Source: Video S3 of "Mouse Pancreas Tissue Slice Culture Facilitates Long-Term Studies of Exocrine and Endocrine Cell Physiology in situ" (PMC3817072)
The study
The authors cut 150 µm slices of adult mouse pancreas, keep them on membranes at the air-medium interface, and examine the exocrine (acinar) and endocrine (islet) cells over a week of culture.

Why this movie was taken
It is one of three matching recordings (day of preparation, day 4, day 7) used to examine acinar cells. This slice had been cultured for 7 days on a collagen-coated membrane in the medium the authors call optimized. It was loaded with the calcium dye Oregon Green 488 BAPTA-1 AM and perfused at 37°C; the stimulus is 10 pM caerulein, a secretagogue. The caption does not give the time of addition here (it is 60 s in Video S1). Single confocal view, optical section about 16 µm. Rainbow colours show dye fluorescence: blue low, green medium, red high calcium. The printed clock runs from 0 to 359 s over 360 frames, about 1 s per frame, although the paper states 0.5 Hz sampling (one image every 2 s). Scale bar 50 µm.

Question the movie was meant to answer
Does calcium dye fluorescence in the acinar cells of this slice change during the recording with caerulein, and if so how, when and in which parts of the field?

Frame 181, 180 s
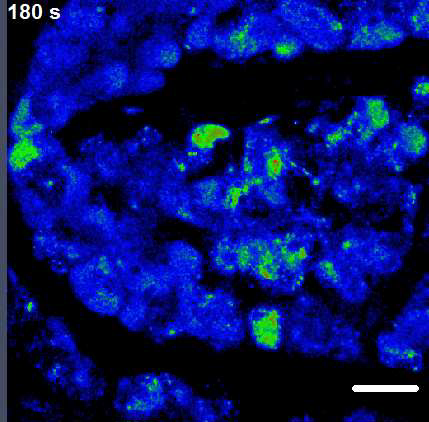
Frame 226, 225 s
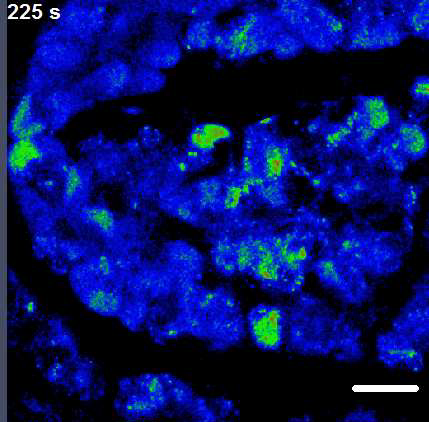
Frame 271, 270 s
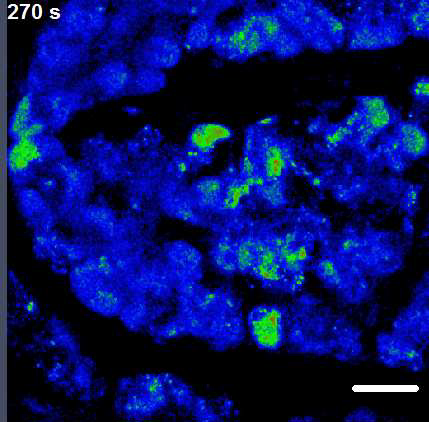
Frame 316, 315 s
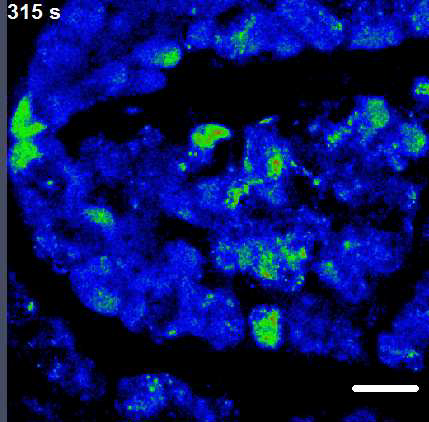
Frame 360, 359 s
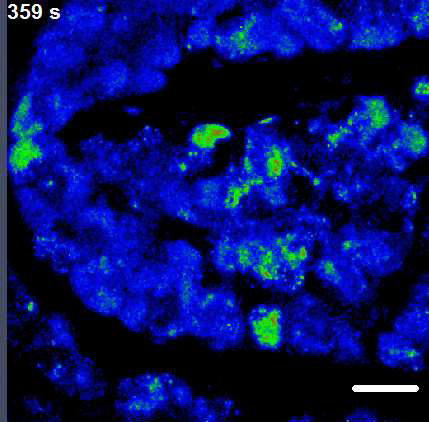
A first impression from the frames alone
Near-synchronous onset at separated sites after a quiet spell. Seen: little is active at 307-308 s; by 315 s four separated sites are raised with resting tissue between them, and onsets fall within about 2 s (notes). Known: calcium waves through gap junctions usually travel at tens of µm/s or less and recruit cells on the way, so a contact wave fits poorly across a cleft and about 100 µm. Inference: a shared trigger such as a change in perfusion or agonist concentration, mechanical disturbance, nerve remnants or a paracrine pulse; chance alignment of oscillators is the simplest alternative. Only already active cells join, which suggests a trigger acting on excitable cells.

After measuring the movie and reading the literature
Four scattered calcium flashes together, probably by chance
In a week-old pancreas slice, four separated groups of enzyme-secreting cells brightened within about two seconds of each other after a lull, an alignment that independently flashing cells would usually be expected to produce now and then, although a weak shared trigger cannot be ruled out.

Acinar cells given a low dose of caerulein pulse their calcium, each acinus largely on its own schedule. In this 7-day slice most active sites pulsed one to three times (32 of 36). The first reader noticed that, after a lull, four separated places lit up almost together near 314 s and suspected a shared trigger. That needs tests of cause (solution log, nerve or paracrine block) that cannot be run here, and the one test that can, onset shuffling, mostly does not support it.

The observation is real. Half-rises are at 313.9, 314.6, 314.7 and 315.4, at sites about 64-196 µm apart. It is the tightest foursome in the film and follows the longest gap, 23.8 frames. There is no drift, focus change, general brightening or frozen compression block. My recheck added two sites that I had missed, one at the top border: 315.9 and 317.0, making five or six in about three frames. About 30 of 36 sites still stay out. Measured by first rise, the four spread over 4-5 frames.

Sliding each site's onset train in time gives four onsets in two frames in 39% of shuffles, 29% with near neighbours merged, and 35-64% with border sites included. Five in three frames gives 15-36%, and first-rise times give no excess at all. The foursome never recurs.

Evidence the other way: keeping only the strongest 17-18 sites gives P=0.04-0.056 for four sites and 0.013 for five in three frames. A cluster straight after a 15-frame gap has P=0.03 in the first list and 0.011-0.023 with borders. These choices followed the data, but they are why I lowered chance from 85% to 75%.

The test flagged 21 coincident sites in Video S2, a visible jump of the field. Otherwise 0 of 2 other movies shows excess synchrony: S1 is ordinary, and S2 is ordinary in steady stretches with neighbours merged, though 0.0025 before that step. The limit is power: four sites could not have stood out.

The paper reports oscillations at all ages; Fig. 4B plots one trace per day, without relative timing. PMC9165796, at the same 10 pM dose, found synchrony within acini but not between them, which independent acini would give. What is left as new is small: one unrepeated coincidence in one slice. S2's clock reads 2 s per frame and S3's 1 s, so '2 s' may be 4 s.

Seen: the coincidence and its shuffle frequency. Untested: independence and any cause.

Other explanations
(1) Shared trigger via perfusion, agonist or temperature, about 12%. For: the strict-threshold and post-lull P values of 0.01-0.05, and two further sites in the next 1-2 frames. Against: about 30 of 36 sites do not respond, resting tissue flat, no repeat; needs pump and solution logs, which are not available. (2) Nerve remnant or paracrine pulse, about 4%. For: acinar cells receive functional cholinergic innervation (PMC6046068). Against: no repeat; needs TTX/atropine/apyrase, cannot be run. (3) Coupling of interior and lower-left edge only (64 µm), about 4%; 2 coincidences, single-pair P=0.034, but one such pair among all pairs is expected by chance (mean 0.49, P=0.37), and the feet differ by 4 frames. (4) Within-site display, focus or codec artefact, about 1%. (5) Contact wave, about 1%: no recruited tissue seen between sites. The remaining 3% is unassigned.

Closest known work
PMC9165796 (opened): nearest. Acute mouse pancreas slices with ACh and cerulein including 10 pM; oscillations synchronised within acini, not between them, functional links only within acini. Same preparation, agonist and dose; differs in being acute, not cultured 7 days, and in using coactivity. Left as new here: only a timing check of one coincidence in one cultured slice. PMC6046068 (opened): nerve depolarisation evokes acinar calcium signals in lobules; an imposed strong stimulus. PMC10952723 (opened): commentary on in vivo CCK spiking and atropine-sensitive field-stimulated oscillations. PMC8305080: not opened, search listing only.

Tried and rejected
Display, codec, drift and focus artefacts. Whole-field subthreshold rise (absent). Recurrence of the foursome (absent). Recurrent pair coupling (one pair, expected by chance). S2 excess synchrony: raw P=0.0 from a field jump; removing only those frames left P=0.0025 at cell level; with neighbours merged and only steady stretches, 0.45 and 0.99. My own first statement that only one weak further site responded was wrong, because border sites had been left out. A check null values included the timestamp ROI; a check removed it and gave the same answer (0.39).

